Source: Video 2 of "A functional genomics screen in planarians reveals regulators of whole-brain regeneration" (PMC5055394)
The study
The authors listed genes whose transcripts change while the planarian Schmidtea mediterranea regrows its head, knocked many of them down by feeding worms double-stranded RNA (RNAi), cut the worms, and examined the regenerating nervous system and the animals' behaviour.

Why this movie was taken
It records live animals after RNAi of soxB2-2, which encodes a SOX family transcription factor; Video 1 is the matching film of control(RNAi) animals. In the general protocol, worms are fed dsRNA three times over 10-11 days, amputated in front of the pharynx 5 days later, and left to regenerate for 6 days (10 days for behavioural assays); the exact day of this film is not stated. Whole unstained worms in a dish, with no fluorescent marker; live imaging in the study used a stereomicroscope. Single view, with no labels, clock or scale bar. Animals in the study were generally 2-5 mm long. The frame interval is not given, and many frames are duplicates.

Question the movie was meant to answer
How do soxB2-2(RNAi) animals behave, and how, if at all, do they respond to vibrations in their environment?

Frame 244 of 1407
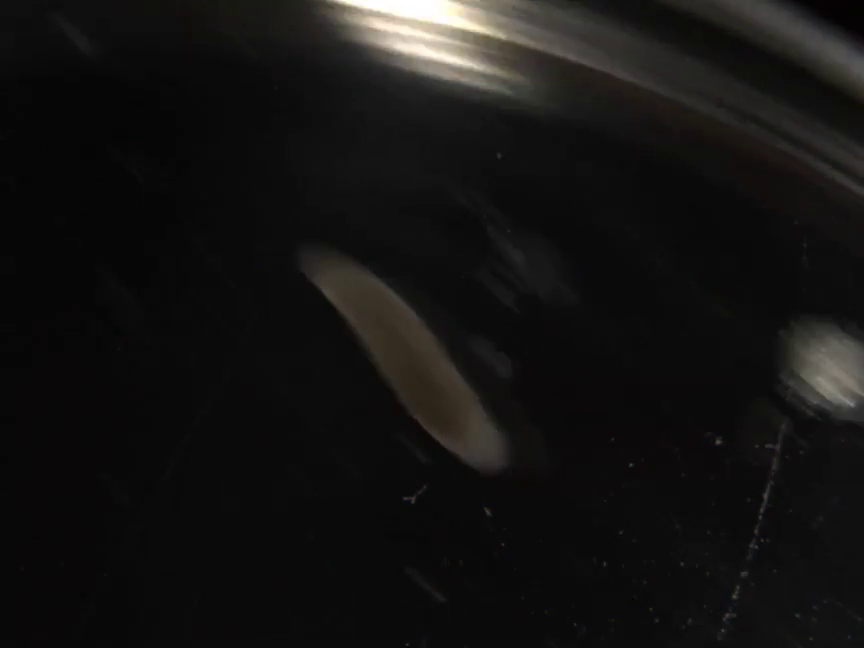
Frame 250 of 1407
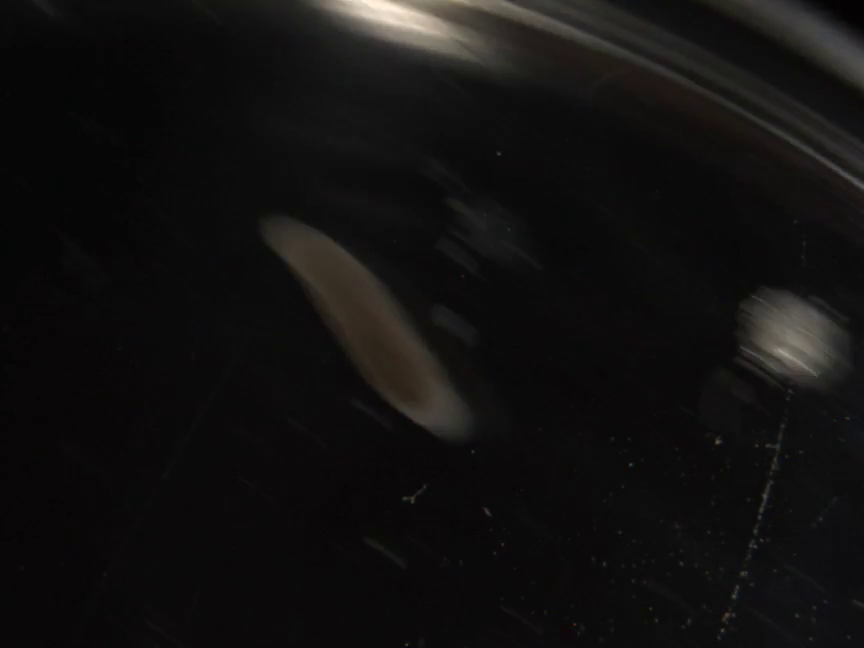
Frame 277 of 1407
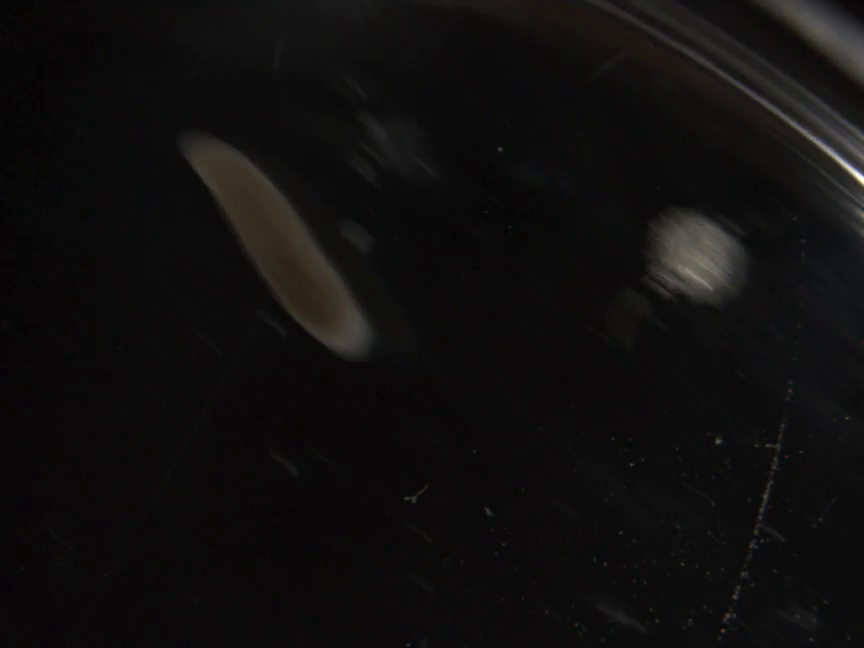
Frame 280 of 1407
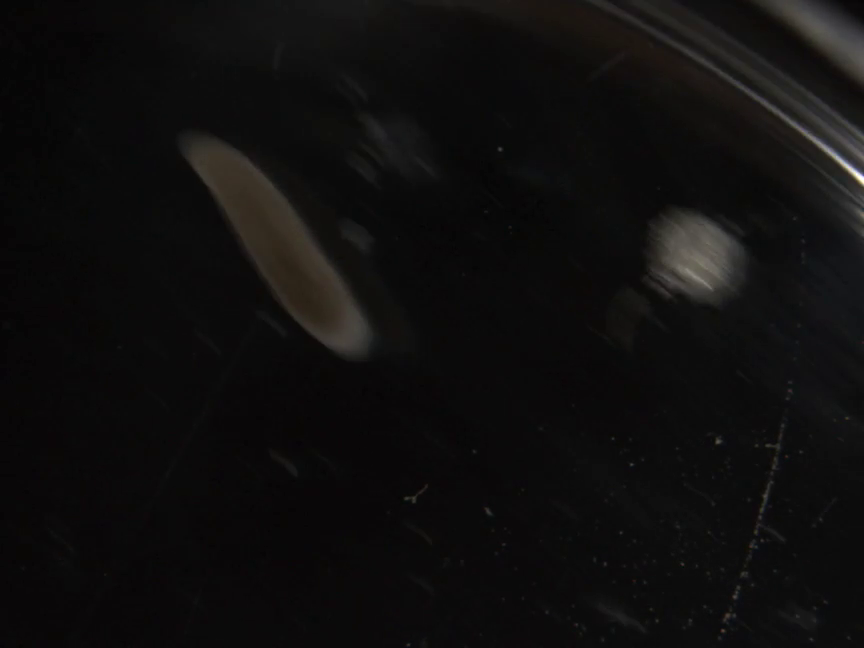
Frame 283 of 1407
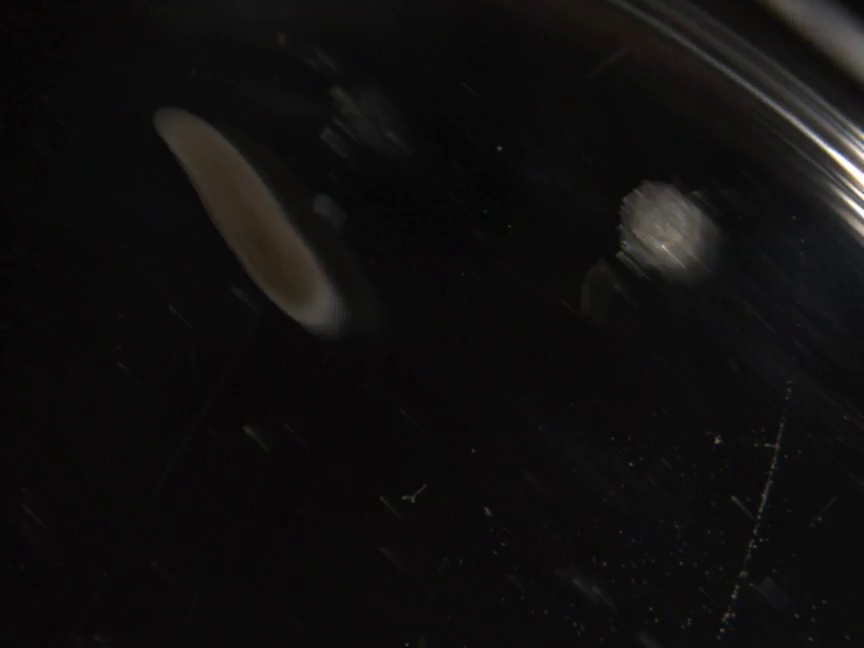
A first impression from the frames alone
Gliding pace is neither arrested nor boosted by the pushes, and no startle contraction occurs. Seen: in sharp views length stays within about 1% of the pre-jolt value, and the head keeps gaining on the loose debris at about the same distance per frame before, between and after the pushes. Inference: if only the link to longitudinal muscle had failed, the stimulus might still have changed ciliary drive. The silence of both effectors points slightly toward a fault in sensing or early relay after soxB2-2 knockdown. This holds only if control worms change their ciliary drive when pushed, which this film cannot show.

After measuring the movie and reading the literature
Pushed soxB2-2 worm keeps gliding without contracting
When its dish was first pushed, one regenerating flatworm with reduced soxB2-2 kept gliding at about its usual pace without shortening, while three control worms shortened; because the controls showed no shared change of gliding pace, the steady gliding does not reveal where the response fails.

A planarian glides on ventral cilia and shortens with body-wall muscle when its dish is shaken. The first reader saw neither effector change in a soxB2-2(RNAi) worm and argued for a fault in sensing or early relay.

The test that argument needs came out against it. Controls must change pace in a consistent way when pushed. With the control dish at rest, 1 of 2 testable worms is faster afterwards (0.43 against 0.21-0.28 px per file frame, while about 25% shortened) and 1 of 2 is slower while it turns, recovering to 0.35. The third has no baseline. Direct muscle stimulation, calibrated taps and ciliary imaging cannot be done from film.

The observation itself stands, for one worm and one push. I tracked debris in the moving dish and compared sharp frames either side of the blur. Length is 268-269 px before and 268-272 px after, at four thresholds. The head advances 0.39 px per file frame before, 0.34 across the push block and 0.38 after. The same approach detects shortening of 16-28% in 3 of 3 controls under pushes of similar image size.

Several measurements speak against a clean null. One short window is about 20% slower, within the worm's own spread, so smaller changes cannot be ruled out. After the second push the same worm becomes 4.7% shorter and 10% wider for hundreds of frames; lighting and focus changed, so this is probable only. The blurred second knockdown worm may also shorten by about 8%. 'Reduced' therefore fits better than 'absent'. Against my own reading, control 1 also sped up after a small earlier nudge, so a speed-up missing from the knockdown is possible.

What is seen is a worm that does not shorten and keeps gliding. Cause is untested. Contraction and gliding are separable in at least one normal worm, so steady gliding cannot tell a lost sensor from a lost muscle command.

The source paper already reports reduced vibration response from these two films, without length or pace in the passages I found; its opened figures show a smaller brain and lower progenitor genes, and no behaviour. Later work with calibrated taps finds reduced contraction after pkd-gene and pou4-2 RNAi. A sensory cause is plausible for soxB2-2 by analogy only.

Verdict: a correctly described null response in one worm, ordinary for this phenotype; the mechanistic step fails.

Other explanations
Rivals 1 and 2 concern the site of the fault; 3 to 6 concern the difference itself and can coexist.
1. Sensory or early relay fault. For: no contraction; probable slight shortening after push 2 suggests muscle can act. Against as an inference from this film: no shared pace change in controls. About 0.5, from outside knowledge, not this film.
2. Central or motor relay fault from a small brain. For: brain/body area about 60% of control, neural progenitor genes down. Nothing in the film tests it. About 0.35.
3. Weaker or smoother stimulus in the knockdown film. For: uncalibrated hand movement; camera frames too sparse to resolve taps. Against: similar peak steps and paths; control 1 is already 17% shorter by frame 335. About 0.2 as a contributor.
4. Ordinary variation, n=1 knockdown worm. For: one animal. Against: 3 of 3 controls respond. About 0.1.
5. A real control speed-up lost in the knockdown. For: control 1 rises about 1.5-fold and rose after the small nudge. Against: it was accelerating beforehand (0.15 to 0.33), control 2 slows, control 3 has no baseline. About 0.2.
6. Blur or threshold artefact. Rejected for push 1; possible for the push 2 shortening.

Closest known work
Nearest result: PMC5055394 itself (source; passages and figures opened) reports the reduced vibration response from these two films. Left as new: only a length and pace measurement in one worm.
PMC11448475 (opened by keyword): pkd1L-2, pkd2L-1 and pkd2-4 RNAi reduce contraction to five taps, scored as percent length change of gliding worms. Same readout; other genes, calibrated taps; no pace after the tap in the passages read.
PMC12626421 (opened by keyword): pou4-2 RNAi, downstream of soxB1-2, reduces vibration-induced contraction with ventral cilia intact. Same phenotype class, sensory basis shown.
PMC6894859 (opened by keyword): gliding is ciliary, scrunching is muscular and cilia-independent. Supports separable effectors; different stimulus.
PMC7017327 (opened by keyword): mechanical stimuli can arrest cilia in other animals; no planarian startle arrest in the passages read.

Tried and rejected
Geodesic length gave a false 5% rise by cutting corners in the bent worm; replaced by a fitted centreline. First debris tracks were lost in blur; a larger clump template fixed this. In the control dish a speck and the scratches disagree by about 20 px during the pushes, so control pace between frames 275 and 499 is not used; after 499 the speck is fixed. Control 2 pace from frame 181 to about 300 is not used, as the frame edge cuts its head. soxB2-2 worm 2 was measured after push 2 (223 to 205 to 225 px): taken at face value that is an 8% shortening, which speaks against 'no response', but it is blurred and shifts against the dish, so not relied on. Frame rate could not be recovered.

